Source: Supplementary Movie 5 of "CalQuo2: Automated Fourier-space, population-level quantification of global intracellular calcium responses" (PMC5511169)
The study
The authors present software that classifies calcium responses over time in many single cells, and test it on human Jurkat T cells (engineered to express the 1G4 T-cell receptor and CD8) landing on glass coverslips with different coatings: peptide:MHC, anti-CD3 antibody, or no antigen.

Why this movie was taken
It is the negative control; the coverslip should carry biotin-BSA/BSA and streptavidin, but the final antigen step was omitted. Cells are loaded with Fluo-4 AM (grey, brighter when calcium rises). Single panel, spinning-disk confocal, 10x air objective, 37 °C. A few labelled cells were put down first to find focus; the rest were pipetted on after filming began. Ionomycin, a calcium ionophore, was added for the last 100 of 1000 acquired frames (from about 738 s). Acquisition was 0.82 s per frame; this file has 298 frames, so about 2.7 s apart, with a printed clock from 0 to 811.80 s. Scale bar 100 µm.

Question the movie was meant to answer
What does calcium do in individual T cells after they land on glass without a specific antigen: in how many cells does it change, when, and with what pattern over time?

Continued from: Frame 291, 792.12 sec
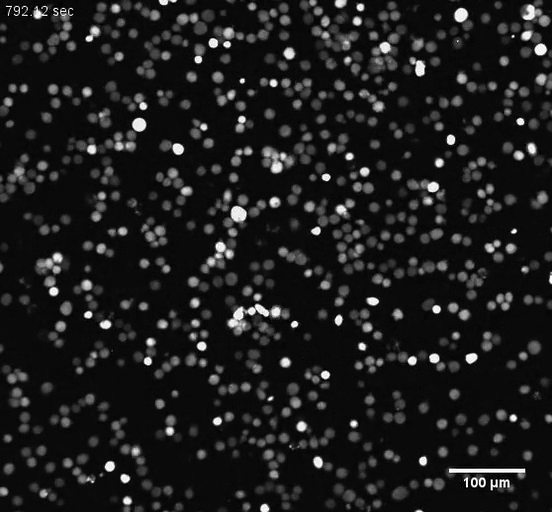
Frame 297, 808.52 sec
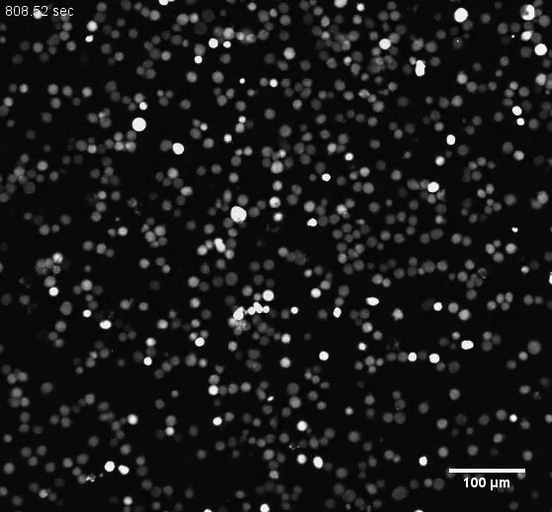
The attached Jurkat cells stay raised by ionomycin, but their decline continues. Over 16 s, the typical cell that holds its place loses another 10% of its Fluo-4 signal, making about a quarter since the peak at 759-767 s. The loss is uneven: some members of the compact cluster and touching row fall by 30-40% while others barely change, and most cells remain about three times brighter than at rest. In Jurkat cells calcium entry speeds up PMCA over tens of seconds (PMC11234650), and high calcium can slow Orai1, so removal could well be overtaking entry on this time scale. Cell outlines stay equally sharp and resting cells earlier lost no dye signal over minutes, so focus or bleaching is a less likely cause, though fading ionophore concentration remains possible.

Clear brightening comes mainly from cells still descending. One appears as a soft blur by about 798 s, sharpens into a bright cell by 804 s and slows; another glides in and stops beside a row of attached cells by 806 s. These are focus and arrival effects, not new calcium rises. Other loose cells creep at roughly 1-2 µm/s, so weak flow persists and this last stretch cannot be scored by position alone.

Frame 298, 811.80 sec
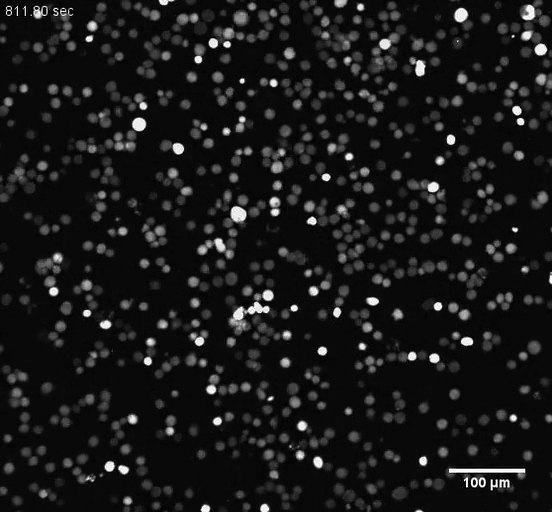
The attached Jurkat cells end the movie still raised by ionomycin but drifting down. Over these 3.3 s the typical stationary cell loses a further 3% of its Fluo-4, in line with the decline since about 767 s, so it ends nearly 30% below its peak. About nine in ten still sit above twice their resting signal, so calcium removal is gaining without yet restoring rest.

Loose cells change most visibly. Several bright ones slide a few micrometres in a similar direction, at roughly 1-2 µm/s as before, and one comes to rest against a bright attached cell. A broad, soft body appears among attached cells, probably another cell sinking toward focus.

Overall, glass without antigen evoked scattered calcium rises, mostly beginning after about 93 s. They took varied forms (brief, sustained or repeated). Only a minority of cells was bright at once, but about three-quarters of tracked cells fired at some point. Their decline before the shared ionomycin rise fits weak, cell-intrinsic triggering, though its molecular cause is not shown here.

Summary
Jurkat cells keep cytosolic calcium low with SERCA and PMCA pumps. In T cells generally, PLCγ1 makes IP3, which empties the endoplasmic reticulum, and STIM1 then opens Orai1. Here the receptor had no specific ligand. The glass was almost empty until cells arrived from about 30-42 s; most had stopped drifting by about 52 s and late arrivals by 66-70 s, with few cells bright. From about 99 s, scattered settled cells raised calcium. Bright cells reached about 125 of 585 tracked cells at 155-178 s, then fell to about 80 at 270 s, 70 at 448 s and 30 by 751 s, about a dozen to twenty of them persistently bright. Individuals kept changing: some fired briefly, some held plateaus and most responders refired. Between 751 and 754 s nearly the whole population brightened together, probably as ionomycin reached it. The rise continued to about 759 s, at roughly four times rest, held until about 767 s, then declined by nearly 30% by the end while loose cells slid among the attached ones.

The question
The movie answers this largely. Without antigen, about three-quarters of tracked cells (roughly 430-440 of 563 not persistently bright, 76-78%) at least doubled their Fluo-4 signal at some time before ionomycin, yet no more than about a fifth to a quarter were raised at once (155-189 s). Half of the first rises came before about 160 s and three-quarters before about 270 s. A typical rise lasted about 40 s, with brief, sustained and repeated forms. The shared rise at 754-759 s shows that the silent cells held working dye, so their silence was mostly real. The counts depend on the threshold, and individual contact times are uncertain. In the paper's four movies with antigen or anti-CD3 on the glass, 68-87% of cells passed one fixed display brightness together within about 95-160 s of filming, against 37% at most here. Display scaling may differ, but antigen seems chiefly to recruit and synchronise cells. The molecular trigger without antigen is unseen.

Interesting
1. Most responders fired more than once, with rises typically one and a half to three minutes apart. One cell fired about seven times between 79 and 643 s at irregular intervals, while another peaked five times about 14 s apart near 700-750 s. Store refilling under weak, continuing IP3 production could set the slow pause and IP3 receptors the fast one. I am sure of the repeats, less of the mechanism. PLC or Orai1 inhibitors would test this. Strong rises in touching cells coincided slightly more often than chance after 300 s, but the excess is a few pairs and light from a bright neighbour may contribute.

2. Activity surged some 40 s after most cells stopped drifting, then declined over minutes, while resting signal stayed steady. Contact may trigger a signal that adapts. The time course is fairly certain, the cause is not. Timing each cell from contact by interference reflection, and comparing Lck- or receptor-deficient cells and passivated glass, would separate receptor from mechanical triggering.

3. Over half of the settled cells measured (286 of 504 below the display ceiling) reached a higher spontaneous peak than their ionomycin peak, so the ionomycin rise was not a maximal calibration here. It also decayed, whereas in the two companion movies checked whose ionomycin rise was equally bright the signal held nearly flat. Diluted or fading ionophore, or stronger calcium removal, could explain this. The measurements are fairly certain, the cause is not. A ratiometric dye, an ionomycin dose series and a final calcium calibration would decide.

